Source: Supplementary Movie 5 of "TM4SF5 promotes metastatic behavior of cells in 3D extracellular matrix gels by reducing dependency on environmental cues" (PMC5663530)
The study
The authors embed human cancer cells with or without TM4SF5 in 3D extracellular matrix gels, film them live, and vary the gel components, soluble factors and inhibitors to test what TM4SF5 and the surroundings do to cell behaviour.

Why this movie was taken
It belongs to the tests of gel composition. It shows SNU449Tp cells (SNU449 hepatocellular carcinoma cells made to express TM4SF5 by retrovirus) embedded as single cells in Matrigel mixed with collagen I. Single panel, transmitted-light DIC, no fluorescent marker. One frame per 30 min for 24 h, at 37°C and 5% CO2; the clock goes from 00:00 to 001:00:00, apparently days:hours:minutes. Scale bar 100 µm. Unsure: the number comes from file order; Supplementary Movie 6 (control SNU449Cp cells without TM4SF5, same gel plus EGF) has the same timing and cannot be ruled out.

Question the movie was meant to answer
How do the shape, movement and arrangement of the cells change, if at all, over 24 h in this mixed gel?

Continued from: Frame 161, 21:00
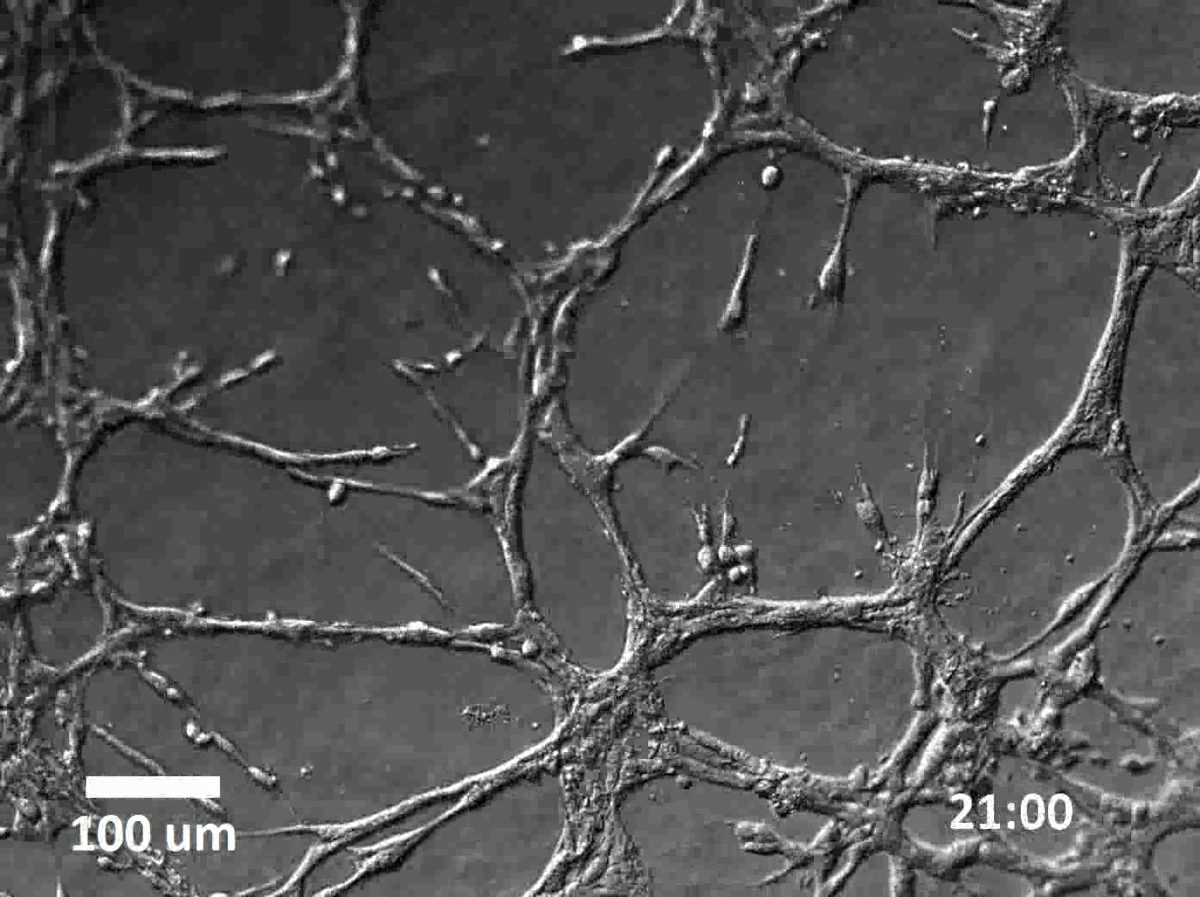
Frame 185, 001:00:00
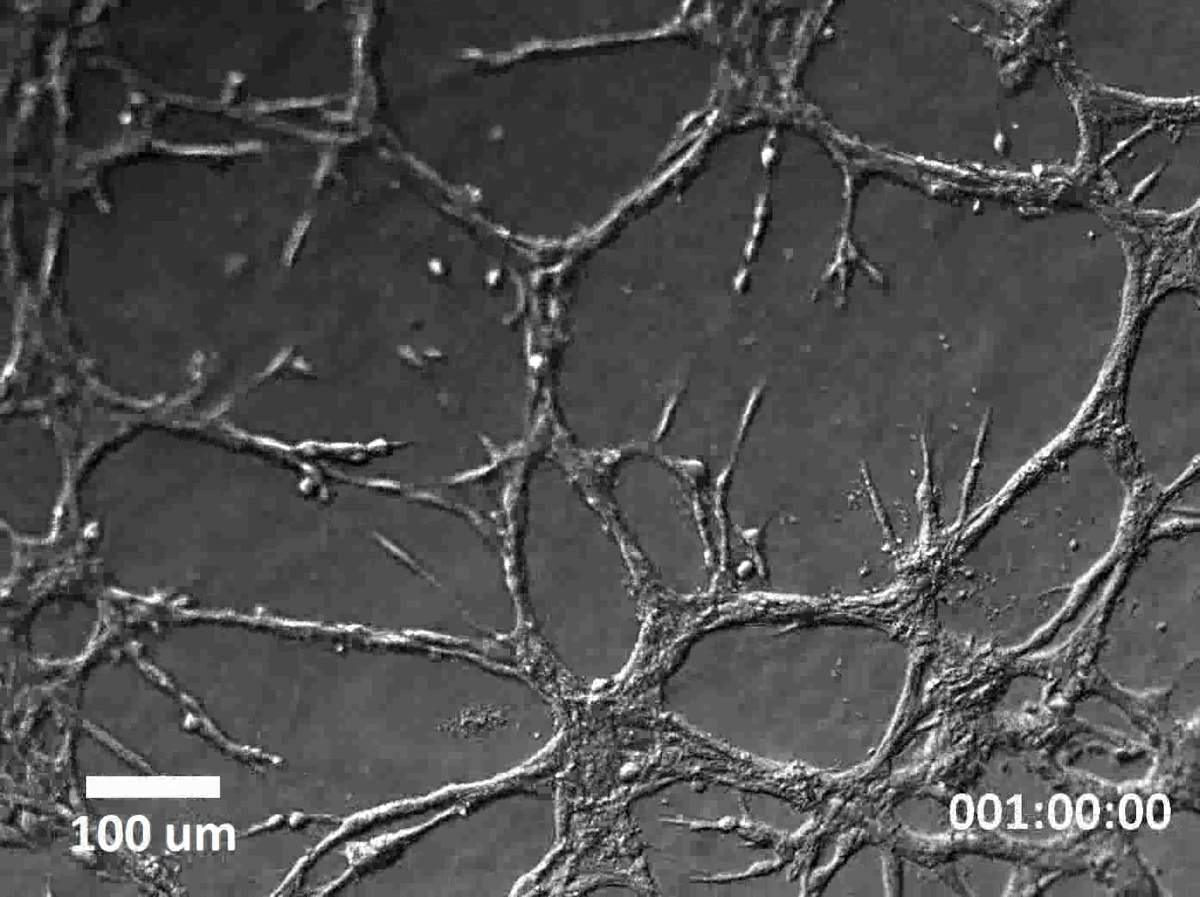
The cells keep the main network stable while growing new branches and closing smaller links. A side branch of the diagonal limb beside the central strut reaches the stalked cluster by about 22:30, forming a small mesh, and the cell that had left the cluster becomes a long spindle linked back to it. Most of its rounded cells have now elongated or joined this structure, which weakens my suggestion of stress.

The link dividing the left mesh parts by 22:00, and a neighbouring strand spans the gap again by about 23:30, so repair need not reuse the same strand. The upper-left diagonal cord becomes smoother as its rounded cells flatten. The top branch regrows along the same line toward the same junction, its thread nearly crossing around 22:30, again favouring a persistent guide. A hanging branch ends in rounded cells by 22:30, then splays several processes, and the free spindle beside it becomes two rounded bodies by 23:30 and elongates again; mitosis followed by respreading is possible in both. At the right hub, a short spike extends to roughly 80 µm, probably by protrusion and cell migration.

Over 24 h, scattered round cells have become a tensed, self-repairing network, but its dependence on TM4SF5 still requires the control.

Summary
Carcinoma cells build and maintain a multicellular network by combining protrusion, adhesion and, probably, integrin-based actomyosin pulling on matrix and neighbours. At 00:00 nearly all are round, singly or in small groups. By 02:59 they have elongated and joined into cords while covering no more of the field, so existing cells, not proliferation, build them. By 05:59 cords connect and enclose a first loop; by 08:59 chains have smoothed and larger meshes have closed. The largest connected structure holds about 12% of the cell-covered area at 03:00, 40% at 06:00, 65% at 09:00 and over 90% from 12:00.

From about 09:00 to 18:00 the network rewires. The left cord reaches the central strut as the strut's old link to the lower hub parts (11:29–11:59), and that link re-forms by 12:59. The upper-left links part by 15:00 and are restored by 18:00; the right-hand cord leaves the lower hub's flank by 17:00 and is reattached by about 19:30. Stray cells join cords, some along thin threads that may be aligned fibres or cell processes. By 24 h the main cords persist, junctions have broadened into multicellular hubs, and side branches still extend, retract and reconnect. Cell-covered area nearly doubles after 03:00, partly through changing focus, so spreading and division probably add to rearrangement later.

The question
Shape changes from spherical to spindle-like within three hours. Movement is local and largely directed toward neighbours or along cords, with some lone cells crossing tens of micrometres and a few leaving structures. Arrangement changes from scattered cells to branching cords (02:59), linked loops (05:59–11:59) and a thicker-corded network with broad hubs (18:00–001:00:00). The movie answers the descriptive question clearly for this field. It does not settle the cause. The neighbouring files match the listed two-colour and spheroid films, so this file fits Movie 5. In the companion film that fits control cells with EGF in the same gel, cords join far more slowly: no closed mesh at 12:00, and most cells linked only near 24:00. In Matrigel alone, the films listed as control cells show mostly round cells, and those with TM4SF5 show spiky clumps without such a mesh. These comparisons fit roles for TM4SF5 and collagen, but single films that differ in EGF, seeding and focus cannot prove them. Unlabelled, half-hourly frames also leave individual tracks and forces uncertain.

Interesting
First, broken links often re-form between the same ends, notably at the upper-left junction (11:59, 18:00), and cells at the top repeatedly reuse one faint line. A lasting matrix track could act as memory; cell traction can bundle collagen irreversibly between neighbours (PMC5635002). The repeated repair is clear; the mechanism is only moderately likely, since one link was repaired by a neighbouring strand instead (23:30). Collagen reflection imaging, with laser cutting of a link and its track, would test it.

Second, the cords resemble endothelial networks, and hubs broaden where cords meet (18:00, 001:00:00). This could be tension-driven thickening or vasculogenic mimicry. Confining collagen I, but not Matrigel, is known to drive other cancer cells into such networks, though over about a week (PMC5698427). The resemblance is clear, but lumens or endothelial character are not shown. Confocal sections, endothelial markers, and myosin or cadherin inhibition would discriminate.

Third, the cells were described as embedded, yet from the first frame they appear to lie in one gently tilted layer, unlike the scattered depths in the Matrigel-only films. Cells may have settled at, or spread along, a soft interface, which could help explain the rapid assembly. Confidence is moderate, because sharpness is only an indirect measure of depth. Z-stacks from time zero with fluorescent beads in the gel would test this.

